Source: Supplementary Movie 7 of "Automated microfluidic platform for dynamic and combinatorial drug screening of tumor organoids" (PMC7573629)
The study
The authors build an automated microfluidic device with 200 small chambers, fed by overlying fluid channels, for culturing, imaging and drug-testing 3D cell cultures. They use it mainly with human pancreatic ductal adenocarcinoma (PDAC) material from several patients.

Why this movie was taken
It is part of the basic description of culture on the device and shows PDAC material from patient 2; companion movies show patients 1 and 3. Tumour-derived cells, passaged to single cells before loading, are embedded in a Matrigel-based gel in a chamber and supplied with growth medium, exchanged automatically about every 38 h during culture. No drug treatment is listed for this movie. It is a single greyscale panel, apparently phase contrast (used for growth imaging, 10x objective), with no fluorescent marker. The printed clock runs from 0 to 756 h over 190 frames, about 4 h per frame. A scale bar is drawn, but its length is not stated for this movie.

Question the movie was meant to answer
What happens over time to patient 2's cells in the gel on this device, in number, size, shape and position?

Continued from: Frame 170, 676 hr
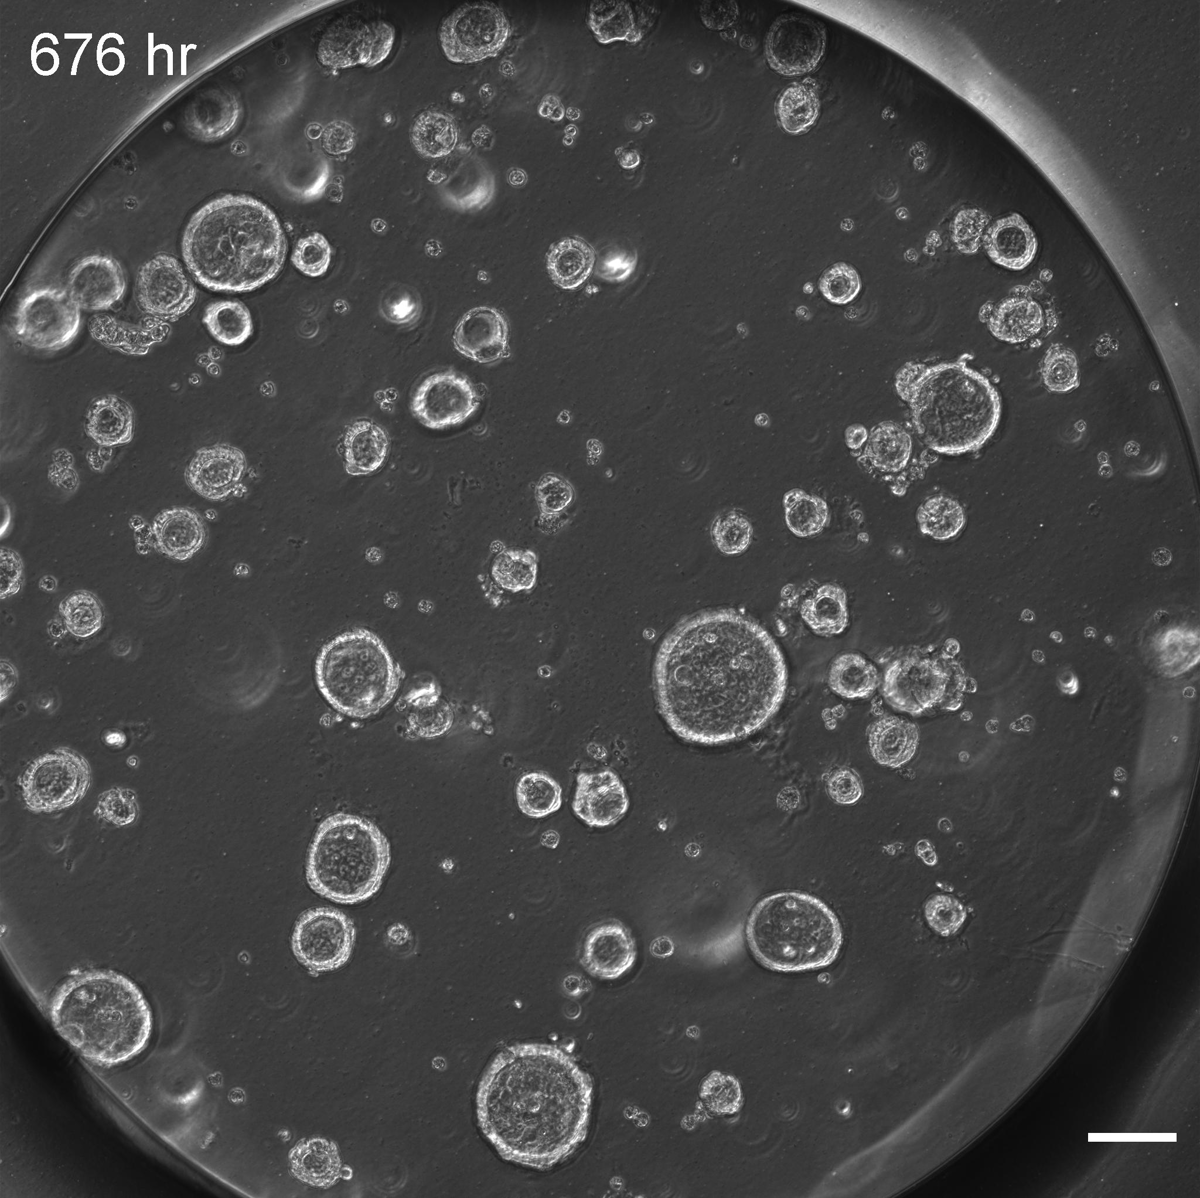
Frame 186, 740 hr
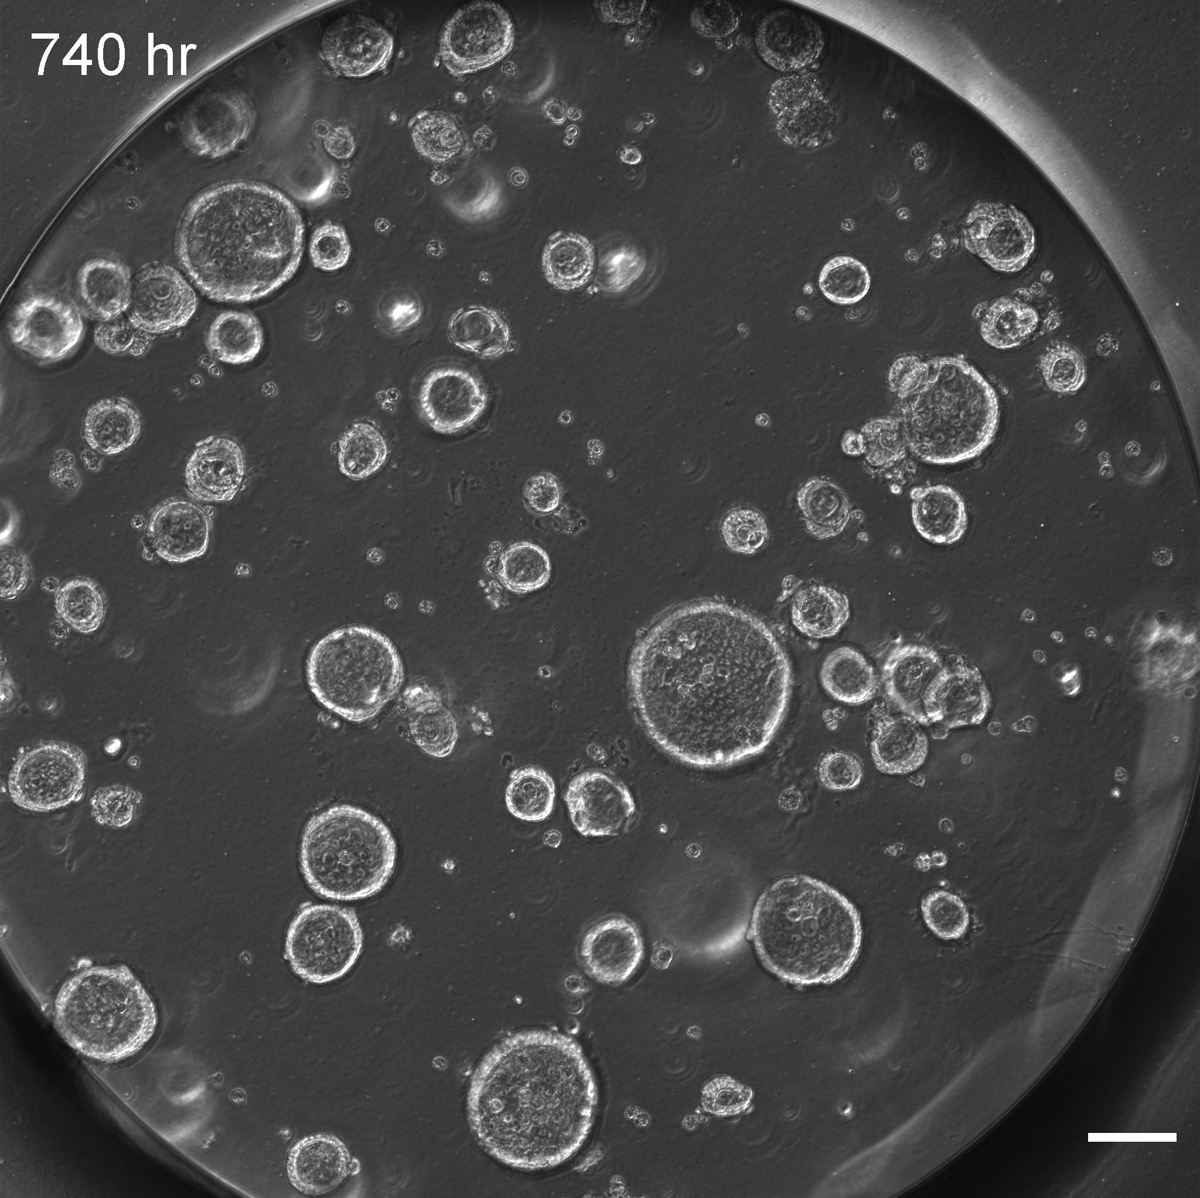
The leading cysts keep inflating, and cystic growth is reaching more of the smaller carcinoma bodies. The largest central cyst and the upper-left one each widen steadily by roughly a fifth, without visible fusion, while the oval one right of the lower centre rounds up, as expected if lumen pressure is rising. The cobblestone mosaic still covers the largest cyst's face as it expands, so the added wall area remains a continuous cell sheet; division and stretching could both supply it.

Several small bodies, including a lobed one left of and above the largest cyst, become smooth and ringed by about 700–720 h, so late starters can still open lumens. Near the upper-right wall, a granular body comes to lie against or over a ringed cyst, but their textures stay distinct, so fusion is not established. The ragged cluster right of the largest cyst resolves into touching, perhaps overlapping, ringed units.

Failure continues too: the lobed mass at the upper-right edge loosens into dull granular material between 688 and 696 h and does not recover, probably through cell death. Most granular singles remain inert.

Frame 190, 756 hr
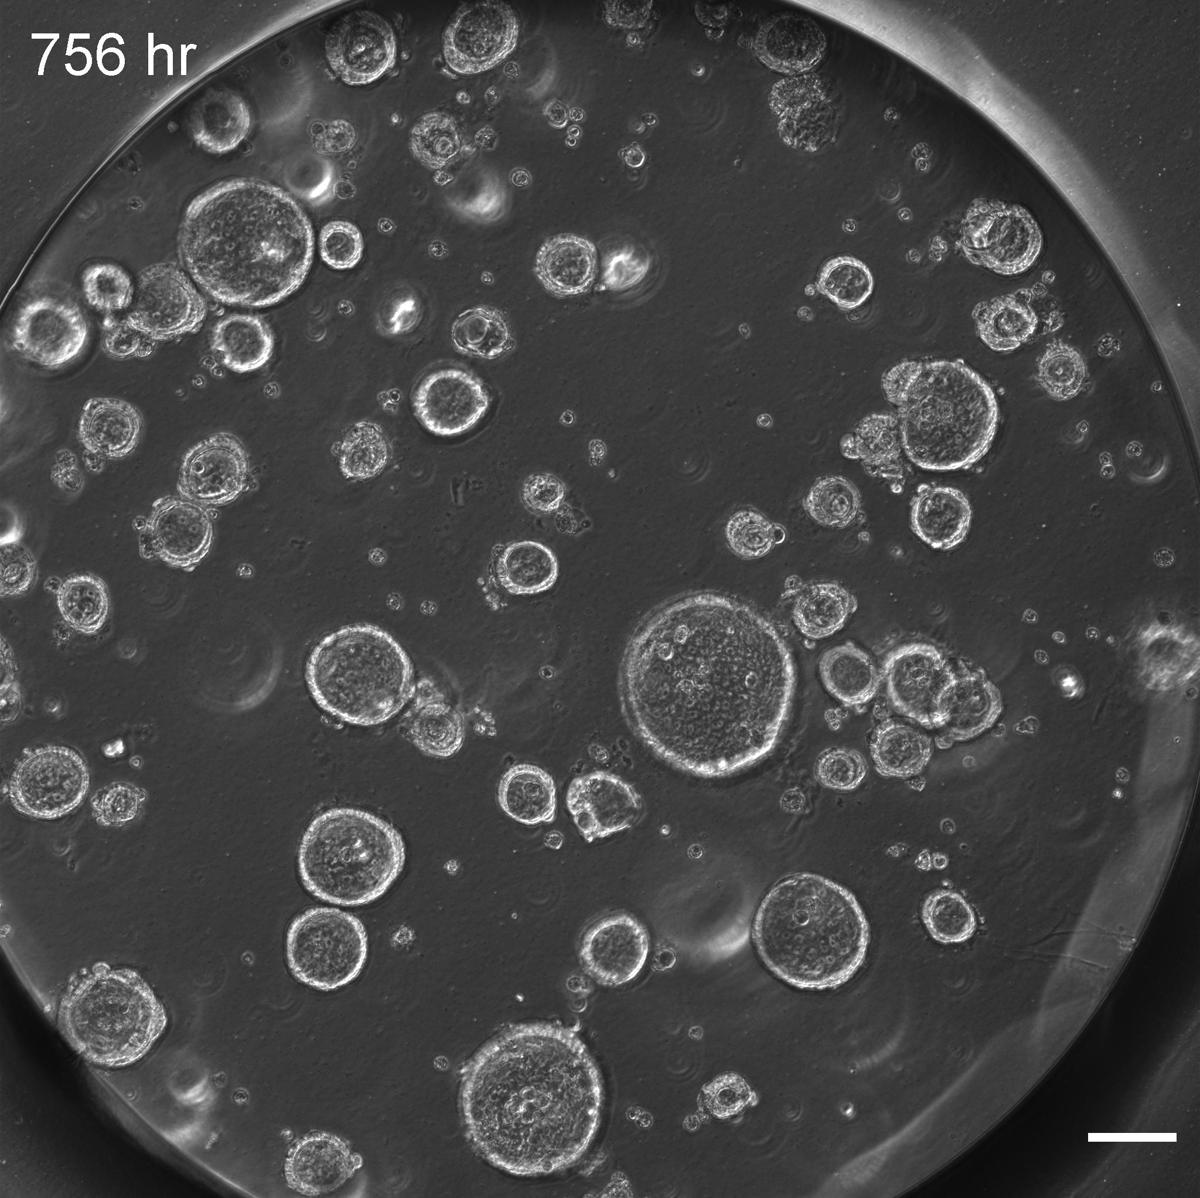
The leading carcinoma cysts are still inflating as the movie ends, so fluid secretion and wall expansion have not visibly reached a plateau. The largest central cyst widens by about 6%, roughly a fifth more volume if spherical, behind a continuous mosaic wall with refractile cells or debris within. The left-central and lower-edge cysts widen by about a tenth. As the upper-left cyst enlarges, the small ringed body beside it shifts away, while nearby inert singles barely move; the cyst is probably pushing through deformable gel.

Integrity still fails locally. The oval body below and left of the largest cyst becomes angular by 744 h and deeply notched by 756 h. Partial leakage or wall contraction could explain this, and recovery, as in the pale-centred cyst above the largest one earlier, cannot be judged.

Over the month, then, a minority of patient 2's cells compact, move and merge, then form cysts at staggered times; most singles remain small and fixed.

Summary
A minority of patient 2's carcinoma cells rebuild epithelium from dispersed singles and small clumps. By 68 h, many contacting groups have compacted, probably through cadherin junctions and cortical actomyosin, and a few bodies have swollen into pale, thin-walled spheres that collapse by about 156 h. From about 68 to 284 h, cohesive bodies travel through the gel, fuse and leave granular neighbours behind; new doublets suggest division, though some re-round. Outlines remain reversible, rounding, lobing or breaking within hours. A persistent ring appears in the largest central body from about 324–332 h, then in others, suggesting walls organising around internal spaces. By 544 h several are smooth cysts, and inflation continues to 756 h. Ion-driven fluid entry probably opens the lumen while division or stretching enlarges the wall; mouse pancreatic carcinoma organoids open lumens by fluid intake and by central cell death (PMC11269295). Between 544 and 756 h the largest cyst widens about 1.7-fold after discounting a focus step at 548 h, roughly fivefold in volume if spherical. Some smaller bodies follow late; others notch, collapse or disintegrate, so growth probably depends on an intact epithelium. Many small granular cells stay inert.

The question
The movie answers this partly. Size and shape are clear: small round cells and clumps at 0 h become compact bodies by 68 h, mixed rounded and lobed bodies by 284 h, and large, mostly round cysts among irregular ones by 544–756 h. Bodies wider than about two-thirds of the scale bar rise from about 3 at 356 h to 13 at 544 h and about 30 at 756 h, touching neighbours included. Position is also fairly clear: some bodies migrate and merge, notably near the lower edge, whereas the largest central one stays near its starting clump and most small singles stay fixed. Cell number is poorly answered, because fusion, splitting, overlap, focus and the early bubble confound body counts, and 4 h sampling obscures mitosis. Proliferation, death and lumens remain inferred without markers. In the companion movie, patient 1's cells already form large smooth cysts by about 180 h, so patient 2's look slow, though this compares one chamber of each.

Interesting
First, founders may differ. The largest central cyst occupies the site of a clump at 0 h, whereas the left-central cyst occupies that of an apparent single cell. Starting in a clump may therefore help without being required, while fusion could create mixed-clone organoids. Confidence is moderate; multicolour lineage barcoding with frequent imaging would test it.

Second, fluid-filled bodies burst within one 4 h frame, and some recover. An upper-right sphere collapsed at 68–72 h and partly re-inflated; a lower-left vesicle collapsed at 332–336 h, leaving an empty pocket in the gel; a pale-centred cyst collapsed at 616–620 h and showed a new centre by 656–676 h. Sudden fluid loss is likely; true resealing is less certain, and early spheres could be ballooning dying cells. Luminal dextran with junction and myosin reporters would test this, as would blocking CFTR or myosin.

Third, many small granular singles persist almost unchanged to 756 h beside growing cysts. They could be dormant, senescent or dead cells retained by gel; I am confident of persistence, not state. Viability dyes, EdU and senescence staining, followed by release and replating, would distinguish these.

